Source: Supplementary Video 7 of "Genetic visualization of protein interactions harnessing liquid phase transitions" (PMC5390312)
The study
The authors develop a genetically encoded way to see protein-protein interactions in living cells. One partner is fused to the self-associating PB1 domain of p62, the other to the tetrameric green fluorescent protein Azami-Green (AG). Interaction of the partners is read out as bright fluorescent puncta. The authors also ask what physical kind of structure these puncta are.

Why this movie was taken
It is part of the characterisation of the puncta. CHO-K1 cells stably co-express PB1-p53 (p53 residues 1-70) and AG-MDM2 (MDM2 residues 1-119), two partners that bind each other. No drug treatment is stated for this movie. Single panel: AG fluorescence (green, reporting where AG-MDM2 is) is merged with phase contrast (grey, showing the cells). One image every 15 min; the printed clock is hr:min and runs from 00:00 to 14:15. There is no scale bar in the frames; the paper describes large puncta in these cells as over 10 µm.

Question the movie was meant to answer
What do the green puncta look like inside living cells, and how, if at all, do their shape, size, number and position change over many hours in culture?

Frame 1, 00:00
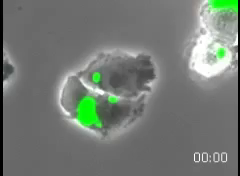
These CHO-K1 cells build a protein assembly from two multivalent parts. The p62 PB1 domain self-associates, in other work into filaments (PMC6978347), so PB1-p53 can display many copies of the p53 N-terminal segment. Each Azami-Green tetramer carries four MDM2 domains, whose known cleft grips the p53 helix. Binding can therefore cross-link chains through tetramers into a network that concentrates AG in micrometre-scale puncta. The bonds are reversible: in another of the paper's movies, the MDM2 blocker nutlin-3 disperses p53-MDM2 puncta in HeLa cells within about two minutes. Such a network could behave as a fluid that flows, rounds up and fuses, or as a stiffer gel or solid aggregate. Hours of filming can help separate these, because a fluid should relax its shape and merge on contact.

With no drug stated to block p53-MDM2 binding, the cells already hold mature assemblies at time zero. In the central cluster, the upper cell has one small oval punctum, while the cell below has a small one near the cell boundary and a very large body with a tapering lobe. That lobe may be a smaller punctum joining, or a body squeezed by the cell; one frame cannot decide. Little AG shows elsewhere in the cytoplasm, suggesting strong partitioning, although the display cuts off weak signal and could hide a dilute pool. A neighbouring rounded, phase-bright cell also contains a punctum; it may be entering mitosis or loosely attached. The cell it touches holds another very large body, so the amount assembled differs greatly between cells.

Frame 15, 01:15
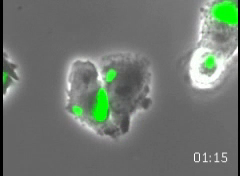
The large AG-MDM2 body in the lower cell behaves like a deformable fluid: it is pulled apart and remerges within about an hour. By 00:15 it has stretched into two elongated arms joined by a thin neck. By 00:30 the arms have parted, and the one near the free edge is breaking into a round droplet and smaller pieces. By 00:45 the small punctum at the cell boundary has joined the other arm. By 01:00 most pieces form one irregular mass, which smooths into a teardrop by 01:15, leaving one separate small punctum.

Reversible PB1 and p53-MDM2 bonds probably let the network rearrange, with surface tension rounding it while forces from the moving, reshaping cell stretch and split it. A rigid aggregate should not do this, although overlap in projection could mimic some contacts. The neighbouring cell's single punctum persists. The phase-bright cell stays rounded without visibly dividing, making ordinary mitosis somewhat less likely.

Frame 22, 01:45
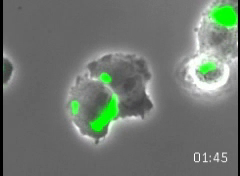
The large AG-MDM2 body is being remoulded by its host cell without breaking. As the lower cell pulls in its upper lobe and rounds up, the 01:15 teardrop bends and develops a waist by 01:30. By 01:45 it has become a continuous band along the border with the neighbouring cell. It lies between that border and a darker central region, probably the nucleus, so it may be squeezed into the space between them. Confinement and cytoskeletal forces would then outweigh the surface tension that would otherwise round it.

This bending strengthens the case for a soft, rearranging network over a rigid aggregate, but a soft gel could also bend this way, so shape alone does not prove a simple liquid. The same cell's small punctum stays separate near the opposite edge, with no contact that would let it fuse. The upper cell's punctum becomes rounder beside the boundary, while the one in the still-rounded, phase-bright cell elongates.

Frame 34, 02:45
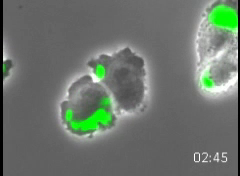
The host cell keeps reshaping its large AG-MDM2 body, which gathers up and then spreads out again within an hour. By 02:00 the band has shortened into a compact, angular mass with a rounded piece beside its lower end, probably pinched off. That piece looks smaller by 02:15 and 02:30. By 02:45 the mass is a crescent along the cell margin, curving around the presumed nucleus, and the piece is no longer distinct, so it has probably merged, though overlap could hide it. A blurred patch beside the neighbour's border may be a fragment or a part lying out of focus.

Cell shape and crowding around the nucleus probably set this form, as the irregular outline is not that of a freely relaxing drop. The old small punctum stays separate even with the crescent close by, so proximity alone does not ensure fusion.

The phase-bright cell flattens against its neighbour with one punctum and no visible division, favouring temporary rounding over mitosis. Its punctum turns round, then elongates, then compacts at the margin.

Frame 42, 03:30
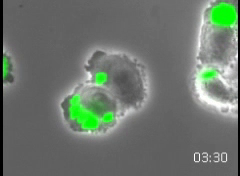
The large AG-MDM2 body now exchanges material at both ends, apparently fusing at one and breaking at the other. The long-separate small punctum lies almost against the crescent at 03:00 and has become part of its arm by 03:15. At the opposite end, a piece has separated by 03:15 and stays apart at 03:30, while the main mass becomes shorter and lumpier. Fusion probably needed direct contact, brought about as the cell moved and reshaped, after which reversible bonds could knit the two networks together. The lumpy outline at 03:30 suggests slow relaxation or continued deformation, as in a viscous or gel-like material.

The blurred AG patch shifts over the presumed nucleus, supporting an out-of-focus fragment above or below it.

The upper cell's punctum turns lobed, oval, then compact without lasting division. The phase-bright cell rounds again at 03:00, then spreads with its single punctum stretched beside its neighbour, again without visible division. That neighbour's large body looks rounder, as expected where surface tension can dominate.

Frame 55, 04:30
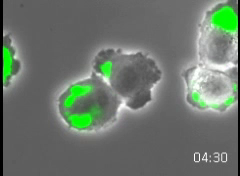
The cells now break their AG-MDM2 assemblies apart faster than the pieces can rejoin, most strikingly in the phase-bright cell. That cell is rounded around a single punctum at 04:15. By 04:30 it has spread, with several small puncta strung around its margin. Its spreading cytoplasm and cortex probably sheared a soft body into pieces and carried them outward, although pieces stacked out of focus in the rounded cell could have looked like one. Again no division is visible.

In the lower central cell, the lumpy mass relaxes into a smooth crescent by 03:45, then splits into two bodies by 04:00. The separate piece has apparently fused into the lower one. Both become irregular again, and the upper body is narrowing at a waist by 04:30.

The upper cell's punctum flattens into a rod along the cell border by 04:15, then becomes a wedge within 15 minutes, probably as pressure between border and nucleus eases. Such fast recovery argues against a rigid solid, but an elastic gel remains possible.

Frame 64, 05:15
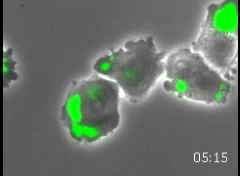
Fusion now regains ground in two cells while the upper central cell's assembly breaks up, so the balance between splitting and merging differs from cell to cell. In the formerly phase-bright cell, now flat and undivided, the scattered puncta coarsen. One from the lower margin lies beside the larger left punctum at 05:00, and a single round body remains there by 05:15, as expected when a fluid network merges and surface tension rounds it.

The upper cell's punctum is a smooth oval at 04:45, smears into a dim arc by 05:00, and by 05:15 has become a round droplet, a tiny one and a blurred patch over the cell body. Cell reshaping probably stretched it until it broke, with part carried out of focus, so the dimming need not mean dissolution.

In the lower cell, the waist seen at 04:30 did not pinch off: that body became a smooth spindle within 15 minutes. By 05:15 it meets the other body end to end, though a persisting notch means fusion is incomplete or they only overlap.

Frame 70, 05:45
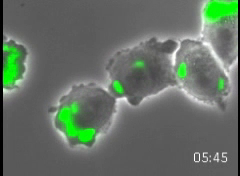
The AG-MDM2 assemblies are now mostly coalescing. In the lower central cell, the two bodies that met end to end are continuous by 05:30, so the contact seen at 05:15 was probably real fusion. The joined mass stays lobed and still has a notch at 05:45, so it rounds slowly or the blebbing, shifting cell keeps deforming it.

The blurred patches also support the focus explanation. In the upper cell, the dim patch sharpens into a compact oval by 05:45, so that material had probably left the focal plane rather than dissolved. In the lower cell, the patch gives way to a sharper lobe against the main body, probably the same fragment docking.

Small neighbours merge too: the upper cell's tiny droplet is no longer separate by 05:30, and the flat cell's pair at its far margin becomes one. That cell's round punctum elongates along the border with the upper cell, probably squeezed there. The leftmost cell shows more AG mainly because it is moving into view.

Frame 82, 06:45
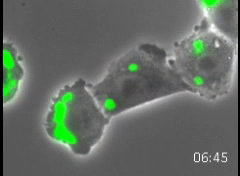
Each AG-MDM2 body now takes the shape its surroundings allow: small puncta round up while the large one stays moulded around the presumed nucleus. As the upper cell spreads into a flatter, triangular form, its two ovals become nearly round by 06:15 and mostly stay so without meeting. Relieved squeezing probably lets surface tension dominate, and a small drop of the same material should relax faster than a large one.

In the lower cell, the docked lobe is absorbed and the lobed mass smooths into a crescent by 06:00, supporting fusion. The crescent parts into two rods at 06:15, is continuous again by 06:30, and by 06:45 has a waist and a bead on a thin neck. A very thin, unseen bridge could have persisted through the gap.

In the flat cell, the far punctum stretches along the margin at 06:00, then compacts. The other blurs into two patches at 06:30 and is one lumpy spot at 06:45, so it broke and rejoined or only shifted in focus.

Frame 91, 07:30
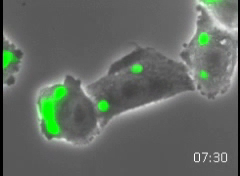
The lower cell keeps redistributing material along its large AG-MDM2 body without breaking it. The bead on a thin neck at 06:45 is drawn into a tapering arm by 07:00. The arm gathers into two lobes at 07:15, and by 07:30 the body is a thick band still joined to a rounded end lobe. Surface tension probably tends to bead the elongated arm, while reversible bonds let material refill the necks as the cell's blebbing margin and protrusions shift. An elastic network changing shape could look similar. The body still curves around the presumed nucleus, which looks free of bright AG.

The upper cell's two puncta stay compact and apart while the cell reshapes its edge. Neither shrinks as the other grows, so any net transfer from the smaller to the larger through dilute cytoplasmic protein is too slow to show here, whereas merging by contact changes size within one interval. This does not say how fast single molecules exchange. In the flat cell, the lumpy punctum becomes a smooth oval by 07:15 and is more compact by 07:30, consistent with fluid relaxation, though refocusing may contribute.

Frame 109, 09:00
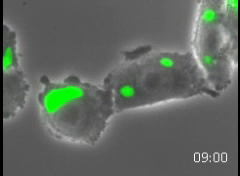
The lower cell's large AG-MDM2 body now heals its weak point and gathers into one smooth mass. The neck to the end lobe narrows to a sharp notch at 08:00, refills by 08:15, and is gone by 08:30, leaving an even crescent. The lower arm then draws in while the body thickens, ending as a short wedge by 09:00. Surface tension probably drives this shortening, with reversible bonds letting the network flow, although a shifting nucleus could also push material along. The inner edge still follows the presumed nucleus, so confinement continues.

The upper cell's two puncta stay compact and separate even as a gap opens beside its neighbour and then closes. The flat cell's puncta blur at different times, more likely from focus than dissolution.

The leftmost cell divides. It is a phase-bright sphere with its AG toward one end at 08:00, is pinched into two lobes by 08:15, and is two cells by 08:30 that flatten by 08:45. One daughter keeps a compact punctum throughout, and the other shows a smaller one at 08:45, so a bright assembly comes through mitosis intact. The field edge hides too much to say how evenly AG was shared.

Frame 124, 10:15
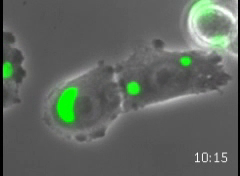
The lower cell's large AG-MDM2 body now stays whole while it swings partway around the nucleus, from the free upper margin to the side away from the upper cell. The 09:00 wedge curves into a bean with a narrow lower arm by 09:30, that arm fills out by 09:45, and by 10:15 the body is a smooth, plump crescent. Its concave inner edge hugs a clearer round outline enclosing a dark spot, probably a nucleolus, which strengthens the nuclear identification. Cytoplasmic flow, or rotation of cell contents as the cell reshapes, probably carries the body, while surface tension keeps it compact within its confined space.

The upper cell's two puncta remain separate and are nearly round by 10:15, as expected for small drops under little squeezing. Both have also grown: since 06:15 their projected areas have risen about 1.9-fold and 1.7-fold without contact, while the lower cell's large body has not enlarged. Continued synthesis of the two partners probably feeds them, although flattening of the puncta could add to the area.

The flat cell balls up abruptly between 10:00 and 10:15, its AG becoming pale, broad arcs. Rounding has probably lifted the puncta out of focus, so this is not evidence of dissolution. Mitotic entry is possible, but this cell has rounded before without visibly dividing.

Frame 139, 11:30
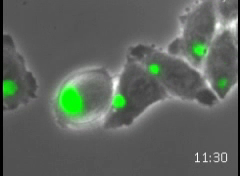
Two cells divide, and their AG-MDM2 assemblies survive mitosis and pass to the daughters. The formerly flat cell's rounding at 10:15 was mitosis after all: by 10:30 two round daughters lie there, both with AG. The upper central cell, flat at 10:15, is a sphere by 10:30 with its puncta at opposite sides, and by 10:45 it has cleaved between them, giving each daughter one. The puncta probably sit passively in peripheral cytoplasm outside the spindle, so inheritance depends on where the furrow falls. Mitosis evidently does not dissolve the p53-MDM2 network here.

The daughters flatten by 11:00, each with one compact punctum. In the other pair, one daughter's diffuse AG sharpens into a punctum by 11:30 as it spreads, favouring refocusing, though some reassembly is possible; its sister's dims and looks uneven, from focus or breakup.

The lower cell rounds up by 11:30, perhaps entering mitosis, and its crescent becomes a plump oval, as a soft body should when confinement against the nucleus relaxes.

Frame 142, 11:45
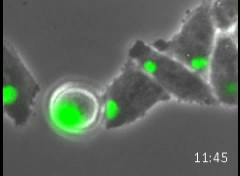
The lower cell completes its rounding, probably entering mitosis. Within 15 minutes it draws in its remaining flat margin and becomes a compact, phase-bright sphere, pulling away from the neighbouring daughter except for a narrow contact. In other mammalian cells, mitotic rounding combines loosened adhesion, cortical actomyosin tension and raised internal pressure (PMC10104879, PMC4148660). No chromosomes or furrow are visible, so detachment or temporary rounding remains possible.

Its large AG-MDM2 body stays whole and rounds only a little further, its length-to-width ratio falling from about 1.3 to 1.2. Most of its rounding had already come by 11:30, when the crescent lost its concave side, as a soft body should once nuclear confinement eases. The haze around it probably comes from the taller cell holding material out of focus, not from dissolution. The body sits well to one side, so a furrow could share it unequally.

In the adjacent daughter, the round punctum flattens into a half-moon against the edge facing the sphere, probably pressed on the cortex, while its sister's stays round. In the other pair, one punctum becomes a two-lobed oval at a cell border; the other remains dim and blurred.

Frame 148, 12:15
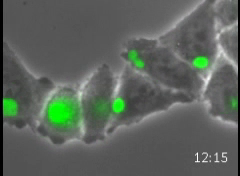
The lower cell's rounding was mitosis, and division shares out its AG-MDM2 very unequally. By 12:00 two daughters sit side by side, and the one toward the leftmost cell holds almost all of the large body, as its off-centre position at 11:45 suggested. The network evidently was not dispersed and re-partitioned, so the furrow probably passed beside it. The sister shows only a faint haze, which by 12:15 is a dim patch: perhaps a small out-of-focus fragment, a dilute pool or early reassembly.

As both daughters flatten and push out ruffled margins, the inherited body goes from lobed and blurred to nearly round within 15 minutes, consistent with surface tension acting on a soft body, though refocusing contributes.

The adjacent daughter's half-moon stretches into a dumbbell by 12:00, then recovers as a compact oval by 12:15, while its sister's punctum elongates and becomes two-lobed. In the other pair, the two-lobed punctum smooths into an oval, supporting fusion or fluid relaxation.

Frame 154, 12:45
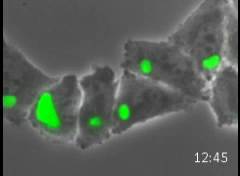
The two new daughters flatten into interphase-like shapes, and the larger inherited AG-MDM2 body is moulded again. It goes from nearly round at 12:15 to a blunt triangle at 12:30, then by 12:45 to a wedge along the margin facing the leftmost cell, with a nearly straight inner edge. Spreading makes the cell thinner, and a re-forming, expanding nucleus probably presses the soft body outward, though no nuclear outline is clear. The haze around it fades as the cell flattens, as expected if that was out-of-focus light.

The sister's dim patch becomes a small punctum by 12:30 and is brighter by 12:45. It therefore probably inherited a fragment that has come into focus, although some reassembly from a dilute pool remains possible.

In the upper daughter, the two-lobed punctum becomes a single oval by 12:30 and stays compact, supporting fusion or fluid relaxation. The neighbouring pair's punctum does the reverse, rounding at 12:30 and then becoming lobed beside the cell border, probably deformed as that border shifts.

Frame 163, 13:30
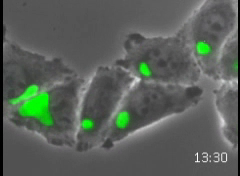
The large AG-MDM2 body is squeezed between its host's presumed nucleus and the leftmost cell, which is pushing along the shared border. The wedge becomes a triangle by 13:00, then sends a fainter, probably thinner lobe along that border by 13:15. By 13:30 this lobe has drawn back into the mass while a different corner extends into an arm, so material probably flows toward whichever space opens.

Across the border, the leftmost cell's blunt punctum stretches into a band by 13:15 and, by 13:30, tapers into a tail. The two assemblies lie almost side by side yet stay separate, with the cell boundary between them. Fusion evidently needs a shared cytoplasm, not just proximity.

Small puncta relax where they can. The one pressed flat along its cell border at 13:00 is nearly round by 13:30 as its cell shifts and narrows. The sister's dim punctum becomes a bright, round spot, favouring an inherited fragment coming into focus, though slow growth is not excluded.

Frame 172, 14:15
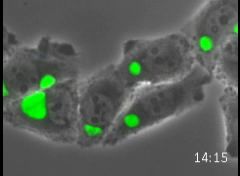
The nuclei and the soft AG-MDM2 assemblies now visibly share the cells' space. In the two latest daughters, outlined nuclei with dark, probable nucleoli become clear by 14:15. The large body draws in its arm by 13:45 and becomes a wedge with its straight side toward one nucleus, supporting the idea that a re-expanding nucleus presses on it. The sister's round punctum broadens and dims at 13:45, looks uneven at 14:00, then becomes a crescent cupped beneath its nucleus, probably squeezed to varying thickness rather than dissolving.

The leftmost cell's tailed band gathers into a compact cap by 13:45, with a tiny spot left where the tail lay. Thinning probably broke the tail while surface tension pulled in the rest. The cap still abuts the large body across the border without merging.

Less confined puncta in the other daughters become nearly round by 14:00. After 14 hours, these assemblies still deform, break and recover, and have passed through division, favouring a viscous, liquid-like condensate over a rigid aggregate. Shape alone cannot measure internal molecular exchange.

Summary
PB1 self-association and p53-MDM2 binding to tetrameric AG probably build a reversible, cross-linked network that concentrates AG-MDM2 in cytoplasmic bodies, already present at 00:00. Over 14 hours, moving cells deform these soft bodies while surface tension probably rounds and rejoins them. In the lower central cell, the large body splits and remerges by 01:15, takes in a small neighbour by about 03:15, splits again at 04:00, and is continuous by 05:30. It then bends around the nucleus as a lobed band (07:30) and smooths into a crescent (08:30). Small, less confined puncta become nearly round and stay apart unless they touch.

Division does not disperse the assemblies. The leftmost cell divides between 08:00 and 08:30, and two more cells divide between about 10:15 and 10:45; in the upper central cell, each daughter receives one punctum. The lower cell rounds up between 11:30 and 11:45, its crescent becoming a plump, rounder body, and by 12:00 one daughter holds almost all of it. As the daughters spread and their nuclei become clear, the bodies are moulded again into wedges and crescents (14:15).

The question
The puncta are bright, compact bodies ranging from small ovals to very large masses, and they are dynamic. Shape shifts within 15 minutes among round, banded, lobed and wedged forms (03:30, 07:30, 12:15, 14:15). Number changes by splitting (00:30, 04:00), apparent fusion (03:15, 05:30) and partition at division (10:45, 12:00). These events also cause the abrupt size changes. Slow growth adds to them in the upper central cell: its punctum's projected area rises about 1.8-fold by 04:45, and its two later puncta enlarge together 1.7- to 1.9-fold between 06:15 and 10:15, probably as new protein is made. The flat cell's puncta and the lower cell's large body change little over that later period, so growth is not uniform. Position follows cell movement and the nucleus. The movie answers clearly how the puncta look and change, but only partly what they are: behaviour favours a viscous, liquid-like condensate over a rigid aggregate, and the dispersal of p53-MDM2 puncta by nutlin-3 within about two minutes in another of the paper's movies shows that the network is reversible, while a soft gel remains possible. Fifteen-minute sampling, a display clipped at both ends and focus shifts limit claims about individual fusions, volume and dissolution.

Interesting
First, the assemblies survive mitosis, and one daughter inherits nearly all of the large body (11:45 to 12:15). Furrow position may therefore create lasting differences in AG-MDM2 content between sisters. I am confident of the unequal inheritance, less so of its consequences. Three-dimensional imaging with a chromosome marker, following total AG in sisters, would test this.

Second, large bodies repeatedly fit against the nucleus and lose that shape when the cell rounds (11:15 to 11:45), so nuclear and cortical forces may set their form. This is fairly likely, though cytoplasmic flow could contribute. Nuclear and membrane markers, with actomyosin inhibition or micropipette compression, would separate these forces.

Third, two puncta in the upper cell grow side by side for four hours (06:15 to 10:15) without the larger one draining the smaller. New protein probably feeds both, and net transfer between them may be slow or the size difference too small to drive ripening; this does not tell how fast molecules exchange. I am only moderately sure. Blocking protein synthesis, with photobleaching of whole and partial puncta and calibrated volume measurements, would distinguish these.

